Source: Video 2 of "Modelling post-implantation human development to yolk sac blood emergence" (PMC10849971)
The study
The authors mix two kinds of human induced pluripotent stem (hiPS) cells on a flat, coated culture dish and follow how the mixed culture develops. One kind (iGATA6) carries a transgene that makes the transcription factor GATA6, which drives extra-embryonic endoderm fate, when the drug doxycycline is added. The other kind is wild type (WT) and lacks this transgene.

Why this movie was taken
It is part of the basic description of the co-culture after induction. Green is EGFP, made together with GATA6 in the iGATA6 cells, with amounts varying from cell to cell. Red marks the WT cells (probably the mKate reporter mentioned in the methods). It is a live time-lapse of one region, apparently a vertical (side-on) section with the dish at the bottom; the orientation is inferred from the frames. The caption gives day 0.5 to day 2 after induction; a clock in hours is printed and reads 48 hr at the end. The frame interval is not given. The file opens with a text card. Scale bar 50 µm.

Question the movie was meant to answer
How are the green and red cells positioned relative to each other, and does this change over time?

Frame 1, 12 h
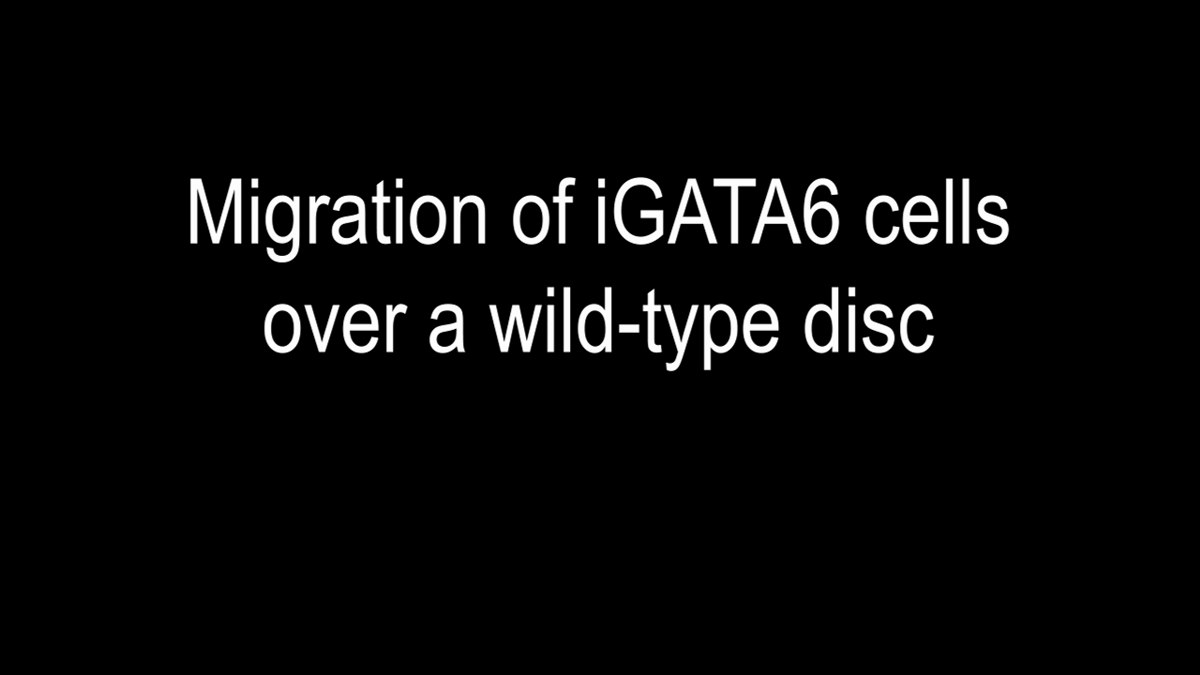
The culture pairs two human pluripotent populations that start with much the same potential and are then pushed apart. In iGATA6 cells, doxycycline switches on GATA6, which in other human pluripotent cells lowers NANOG and POU5F1 and raises endoderm and basement-membrane genes such as LAMA1 (PMC4495396). EGFP is made together with GATA6, so its brightness should roughly report each cell's transgene dose. Wild-type cells lack the transgene and should stay epiblast-like, probably held together by E-cadherin in compact colonies.

In the embryo, hypoblast comes to lie as a layer against the epiblast. How the two fates sort is debated: mouse work points to surface fluctuations more than static adhesion or tension (PMC8896887), and to protrusive migration of endoderm cells (PMC11906357). On a flat dish, layering could come from iGATA6 cells climbing over the colony, from wild-type cells spreading beneath them, or from local division and loss; a side-on section can help separate these.

No cells are visible yet, because this frame is only a title card. Its wording, migration over a wild-type disc, is the authors' interpretation, still to be tested. In the study's companion wide-field recording, wild-type cells over the first 12 h lie singly or in small clusters among more numerous EGFP-positive cells, so this culture probably starts mixed.

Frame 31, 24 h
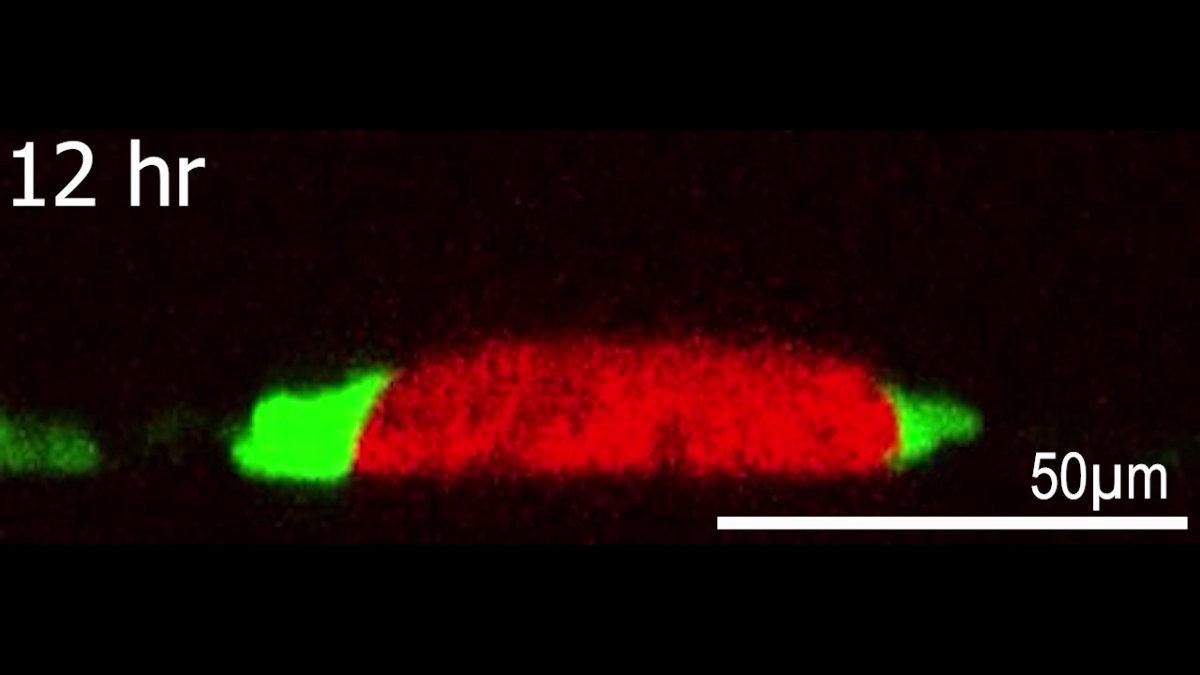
At 12 h by the printed clock, wild-type and iGATA6 cells already occupy separate territories, side by side rather than layered. The wild-type cells form a compact, domed disc about 59 µm across with a flat base, which fits a colony attached to the dish and probably held together by E-cadherin. iGATA6 cells abut both flanks, and no EGFP is detectable across the disc's top or beneath it in this section.

EGFP shows that the transgene is already expressed, strongly in the cell or cells on one flank, which spread over about 13 µm of dish, and more weakly on the other and in a detached neighbour, so GATA6 dose probably differs too. The brighter flank leans up the disc's shoulder, which could be early climbing or simply packing against a curved edge. The sharp boundaries suggest limited mixing. The companion wide-field recording shows wild-type cells scattered among iGATA6 cells in the hours before this, so sorting and local growth are likelier sources than separate seeding. This is the first biological view, so no movement can yet be inferred.

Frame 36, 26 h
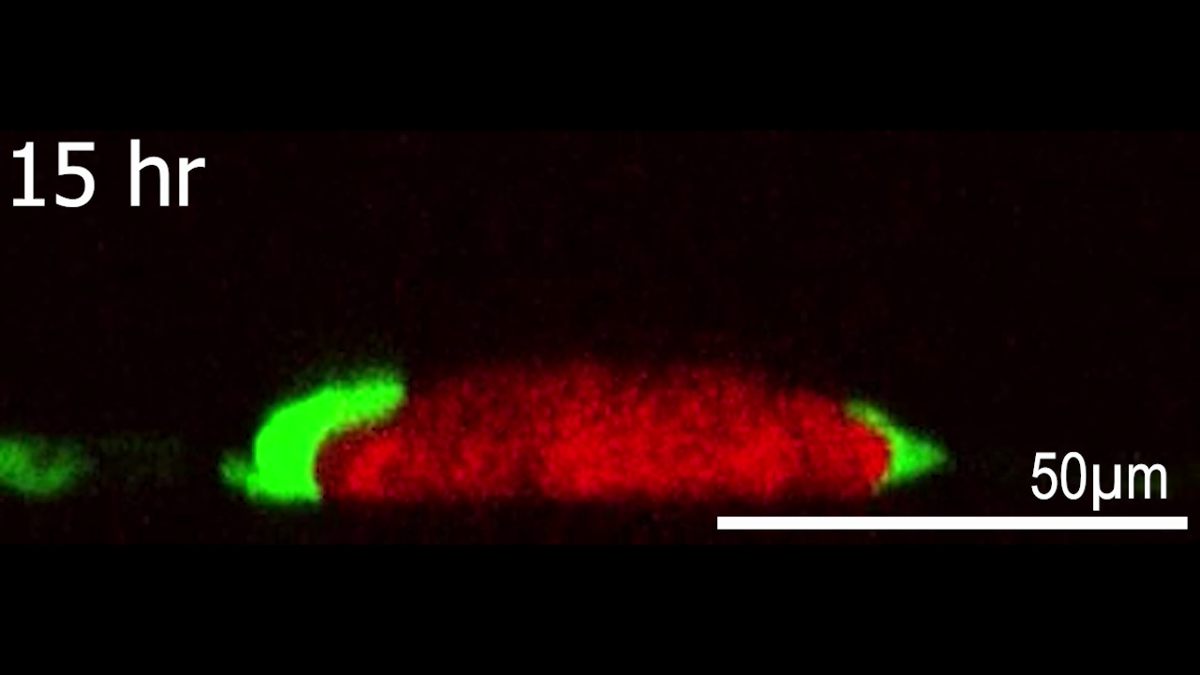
Between 12 and 15 h on the printed clock, iGATA6 cells begin to overlap the wild-type disc from both flanks, so the side-by-side arrangement is starting to become layered. The strongly EGFP-positive flank now arches as a tongue over the disc's shoulder, its overhang growing from about 4 to 10 µm. Its tip advances only about 1 µm, though, while the wild-type base pushes out about 4 µm beneath it. The disc loses between 1 and 2 µm of height at the same time, so its cells are probably spreading outward rather than growing. The flank's contact with the dish narrows from about 13 to 8 µm, as expected if this spreading displaces it.

The opposite, dimmer iGATA6 cell gives better evidence of climbing: its outer end draws in by a few micrometres as a thin extension reaches about as far up the disc, while the disc edge there moves only about 1 µm. GATA6 probably changes adhesion and motility so that these cells spread over the colony surface while wild-type cells keep the dish. The top centre remains uncovered, and cells shifting through the section could mimic part of this change.

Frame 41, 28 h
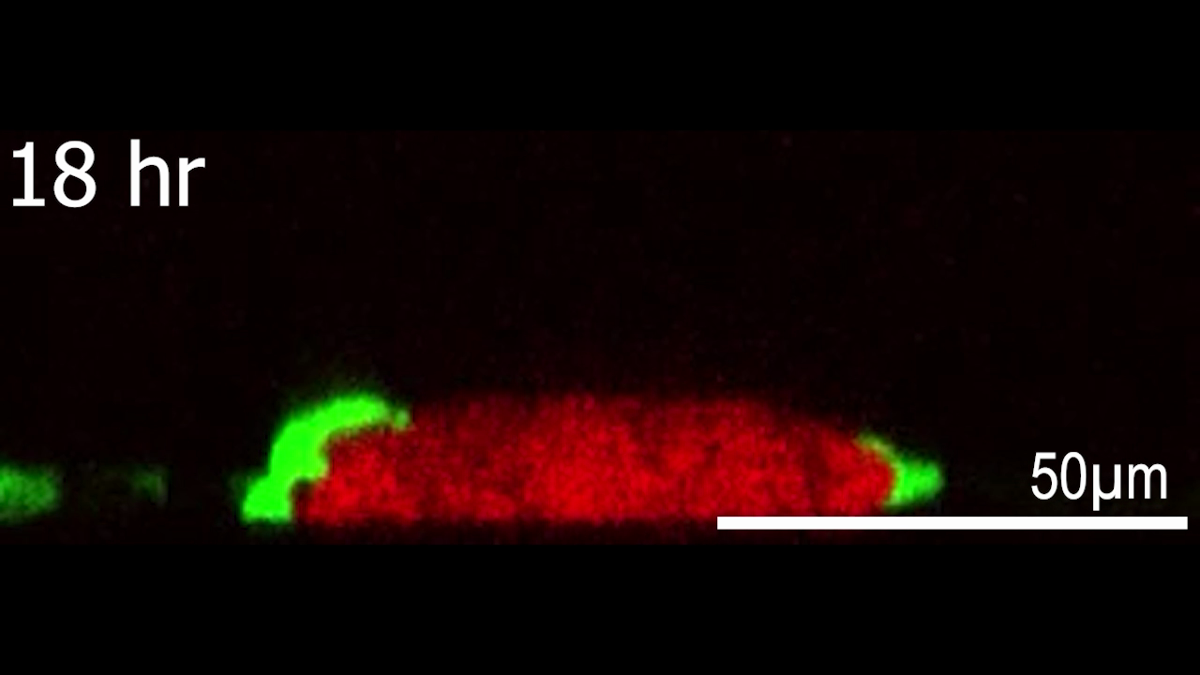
Between 15 and 18 h on the printed clock, the iGATA6 cover over one shoulder grows mainly because wild-type cells spread beneath it. The wild-type base pushes outward by about 2 µm on that side, so the disc becomes slightly wider while its height stays near 12 µm. The overhang lengthens from roughly 10 to 13 µm, yet its leading tip hardly advances.

The strongly EGFP-positive tissue thins from a thick wall into a narrower strap that still reaches the dish by a foot about 6 µm wide, against about 8 µm before. It is probably stretching over the wild-type surface while losing substrate contact. A constriction above the foot could mark a boundary between two cells or one deformed cell. The small bead at the tip may be a protrusion or bleb, so it does not yet show forward crawling.

The opposite, dimmer cell does not climb further, and its thin extension draws back about 1 µm, so its early advance is not sustained in this interval. The boundary stays sharp, and the top centre remains bare.

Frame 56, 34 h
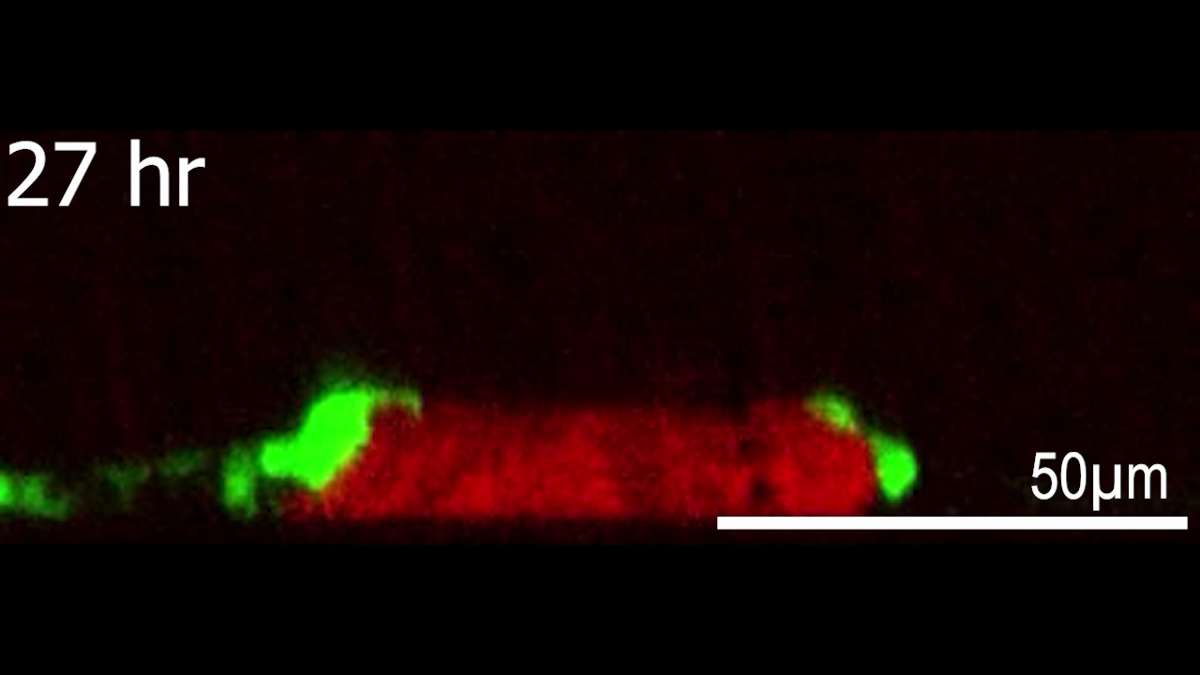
Between 18 and 27 h on the printed clock, iGATA6 cells shift further onto the wild-type disc, which strengthens the layering. The strongly EGFP-positive flank keeps a foot about 6 µm wide until 24 h. By 27 h its body sits about 2 µm higher, and a wedge of wild-type cells has extended a few micrometres beneath it. A weaker EGFP-positive foot beside it still reaches toward the dish, perhaps the same cell's thinning rear or a neighbour. The tip advances only about 1 µm, so wild-type undercutting still contributes here, probably with detachment or contraction of the rear.

The opposite cell climbs: its upper end moves about 5 µm inward, mostly after 21 h, while the wild-type edge below recedes about 2 µm, so the gain exceeds that retreat. Its lower end stays within about 1–2 µm of the dish level throughout, so it elongates up the disc rather than lifting off.

The disc flattens by about 1 µm without widening clearly, so cover is not simply tracking its growth. Weakly EGFP-positive iGATA6 cells now form a nearly continuous strand toward the strong flank, perhaps as followers or cells entering the section. The top centre remains bare.

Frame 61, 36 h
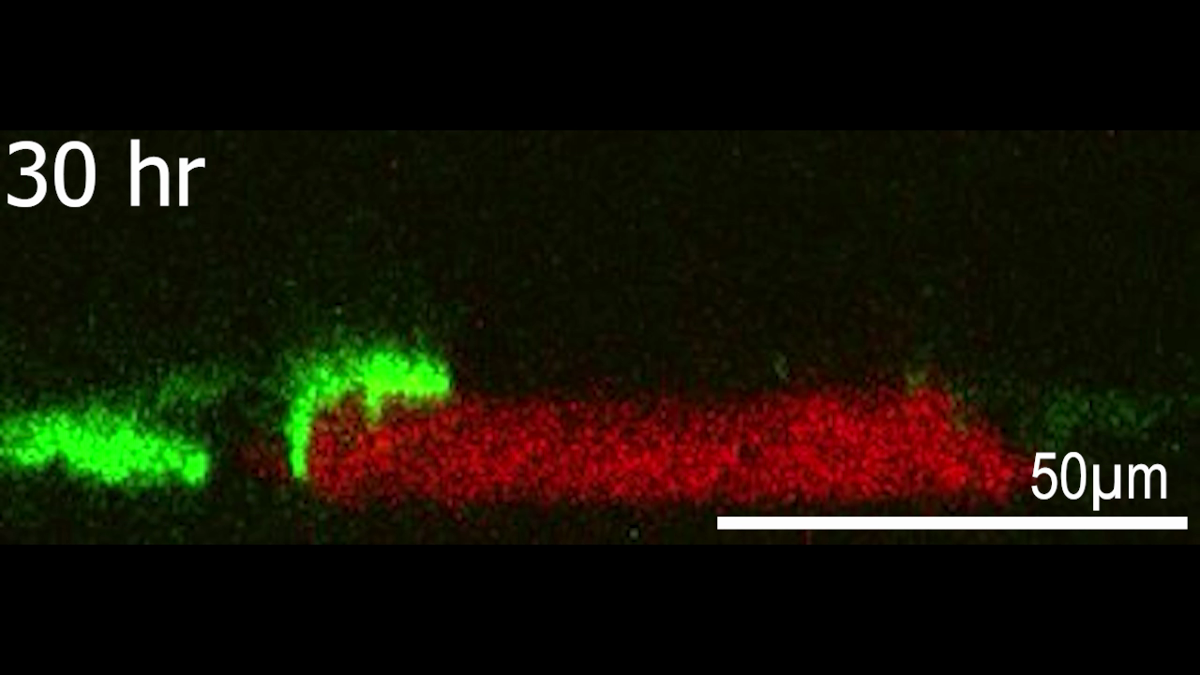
By 30 h on the printed clock, the strongly EGFP-positive cover has become a hooked sheet on the wild-type disc, with most of its mass now on top. Its tip lies about 3 µm farther inward and its thick flank has become a thin trailing limb, as expected if the cells spread over the colony and draw their rear along. The limb ends about as far above the dish as before, so the rear has not lifted further. Dim wild-type signal also lies just outside the limb, so in places iGATA6 tissue sits between wild-type cells. A small EGFP-positive projection dips into the disc's surface, perhaps probing between them.

A strong, elongated iGATA6 cell or group lies low beside this flank, where the strand was weak; it may be a follower, but its arrival was not seen.

The opposite climbing cell is gone, leaving faint traces, and the disc is about 14 µm wider, almost all on that side. Its sectioned area rises by more than a quarter in 3 h, too fast for growth alone. The grain and background also change abruptly, so a shifted section or new settings probably explain much of this. Cover there is not sustained in this plane, and the top centre remains bare.

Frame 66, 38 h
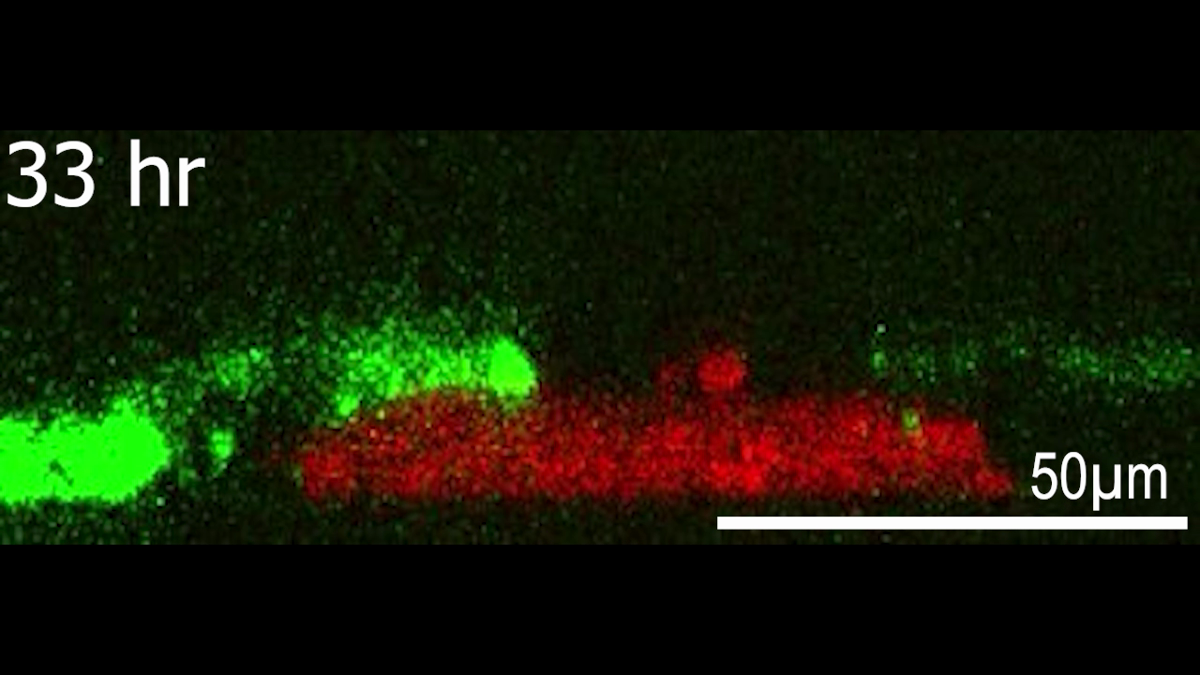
Between 30 and 33 h on the printed clock, the strongly EGFP-positive iGATA6 cover makes its clearest advance yet across the wild-type disc. Its leading tip moves about 9 µm inward while the disc's near edge shifts by less than 1 µm, so wild-type undercutting, important earlier, cannot explain this step. The trailing limb is gone and the rear now rests on the shoulder, as expected if the cells crawl forward and pull their tails up. EGFP is concentrated in a compact front, perhaps a separate cell, with a dimmer, possibly thinner, sheet behind it. The projection into the disc has disappeared, so it was transient or has left the section.

The strong iGATA6 cell or group beside the disc draws back about 4 µm, weakening my follower idea, although a faint strand still bridges toward the cover. It also looks thicker, but the EGFP background has risen too. On the opposite flank, a weak EGFP-positive band reaches inward past the disc's edge but hangs a few micrometres clear of the surface, so it is not yet cover; only a small EGFP-positive spot sits on the shoulder.

A wild-type body about 5 µm across sits on the bare centre; it is probably an extruded dying cell or fragment.

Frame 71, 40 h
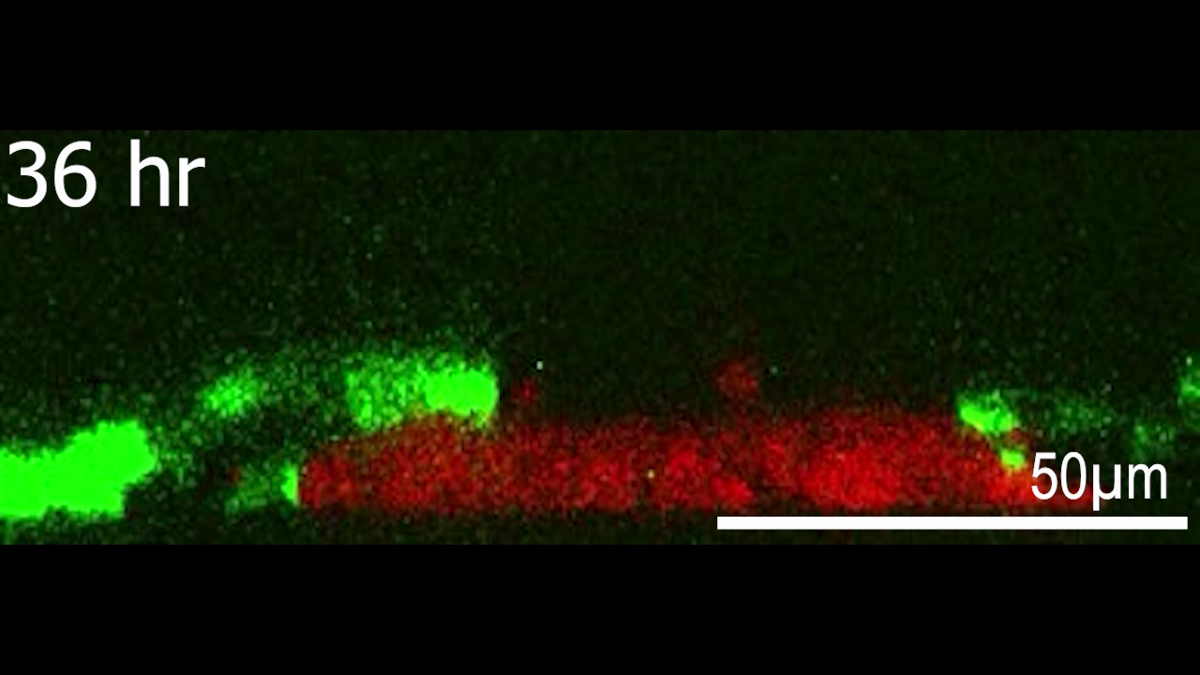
Between 33 and 36 h on the printed clock, the iGATA6 cover holds its place on the wild-type disc but shortens instead of advancing. Its leading tip retreats about 4 µm and its rear draws in about 2 µm while the disc edge beneath barely moves, so the cells are probably contracting between crawling steps. Last interval's 9 µm gain was therefore partly transient. The strongly EGFP-positive front lengthens from about 5 to 8 µm, which could reflect cell rounding, more reporter or a shift in the section.

Outside this flank, the strong iGATA6 cell lifts its near end off the dish without closing the gap, while a small EGFP-positive contact appears at the disc's foot, so not all iGATA6 cells are on top.

On the opposite shoulder, compact, brighter iGATA6 cells or fragments replace the faint overhang, and a dim wild-type wedge extends several micrometres beneath them, consistent with renewed undercutting. The centre remains bare; its wild-type body fades, which fits dying debris.

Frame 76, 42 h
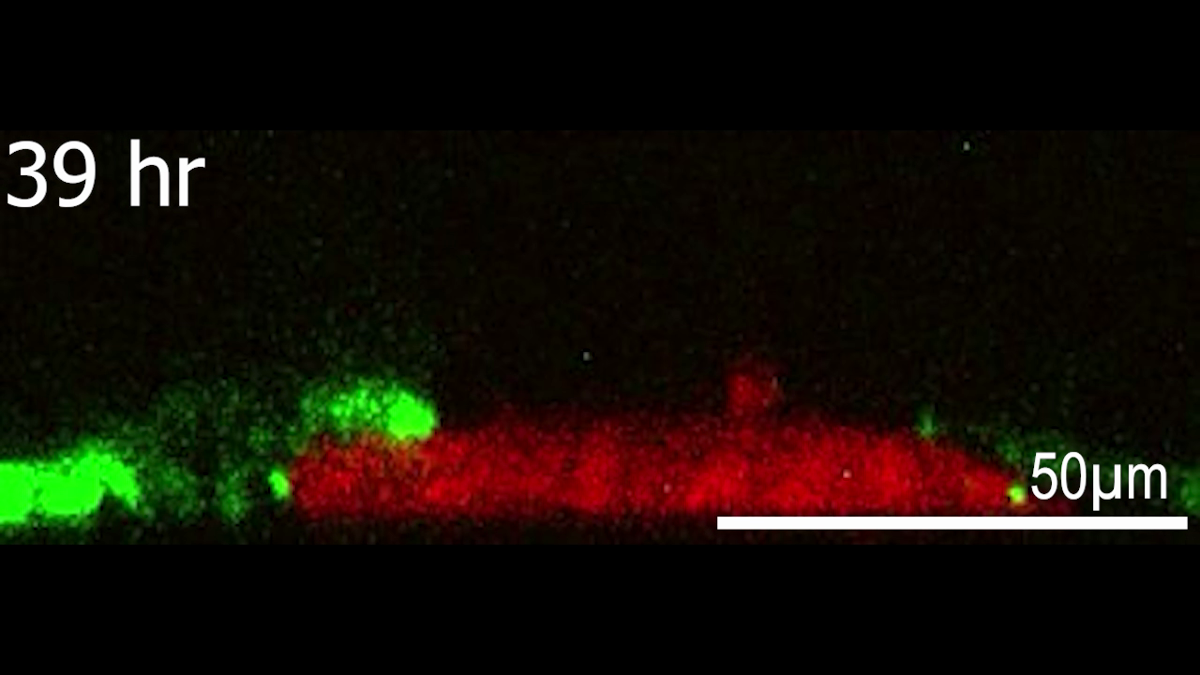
Between 36 and 39 h on the printed clock, the iGATA6 cover retreats again and has now given back essentially all of its clearest advance over the wild-type disc. Its tip moves back about 7 µm and its rear moves 2–5 µm outward, while the disc edge shifts only about 1 µm. The cells therefore slide back and probably also shorten. Weak grip on the wild-type surface, or pull from dim iGATA6 cells now bridging the outer gap, could allow this. The strongly EGFP-positive front shrinks from about 9 to 5 µm; the image is dimmer overall, so a change in section or settings remains possible, although the tip itself stays sharp.

The strong outer cell flattens back toward the dish, so its lifting was transient, while the small contact at the disc's foot persists. The opposite shoulder loses its compact iGATA6 cells, leaving traces. Cover is thus mobile and reversible, and the centre stays bare. The wild-type body there persists and now appears joined to the disc, weakening my dying-debris reading.

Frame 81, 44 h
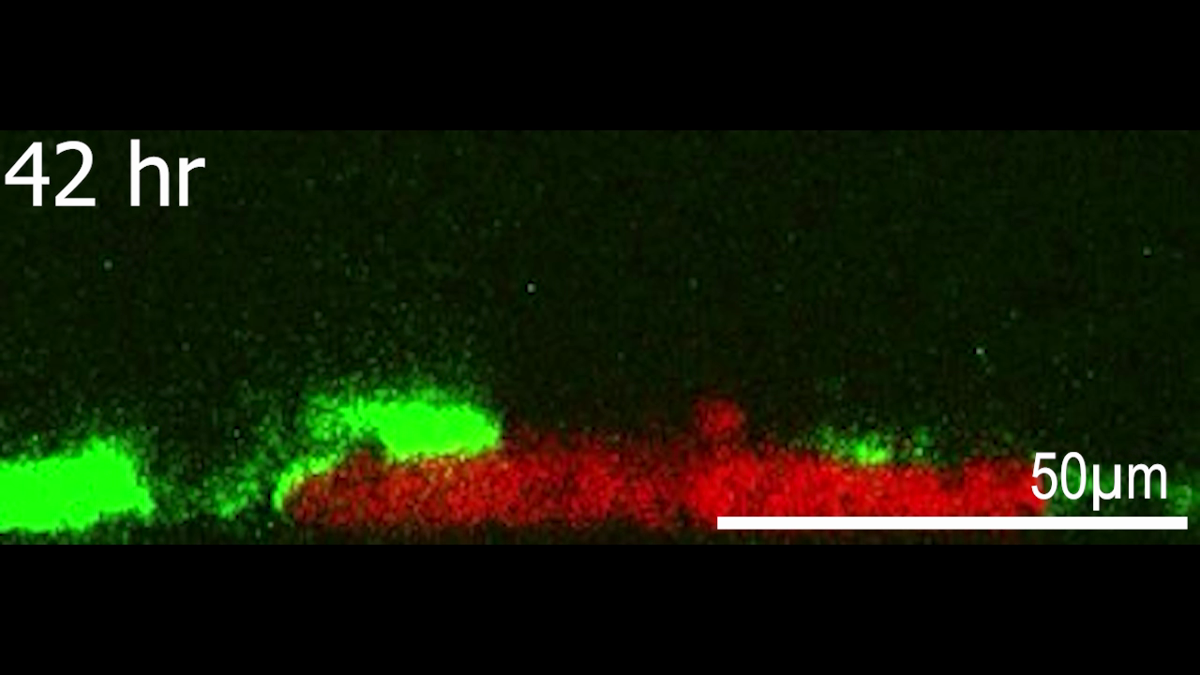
Between 39 and 42 h on the printed clock, the iGATA6 cover re-extends across the wild-type disc. Its leading tip advances about 7 µm while its rear and the disc edge below shift by less than 1 µm, so the cells lengthen over the colony without being undercut. This recovers the last retreat but still falls short of the 33 h position, which favours repeated protrusion and withdrawal and makes a lasting failure of grip less likely.

The strongly EGFP-positive front grows from about 5 to 13 µm, lying flat on the wild-type surface. Spreading, merging or a strong cell entering the section could contribute; the EGFP background also rises, so brightness alone does not show more GATA6.

The small contact at the disc's foot becomes a thin strip wrapping up the shoulder, probably a second iGATA6 cell or process climbing. On the opposite side, a small iGATA6 patch now sits farther inward on top, its origin unclear. The centre stays bare, and the wild-type body there looks rounder and more distinct, making debris plausible again.

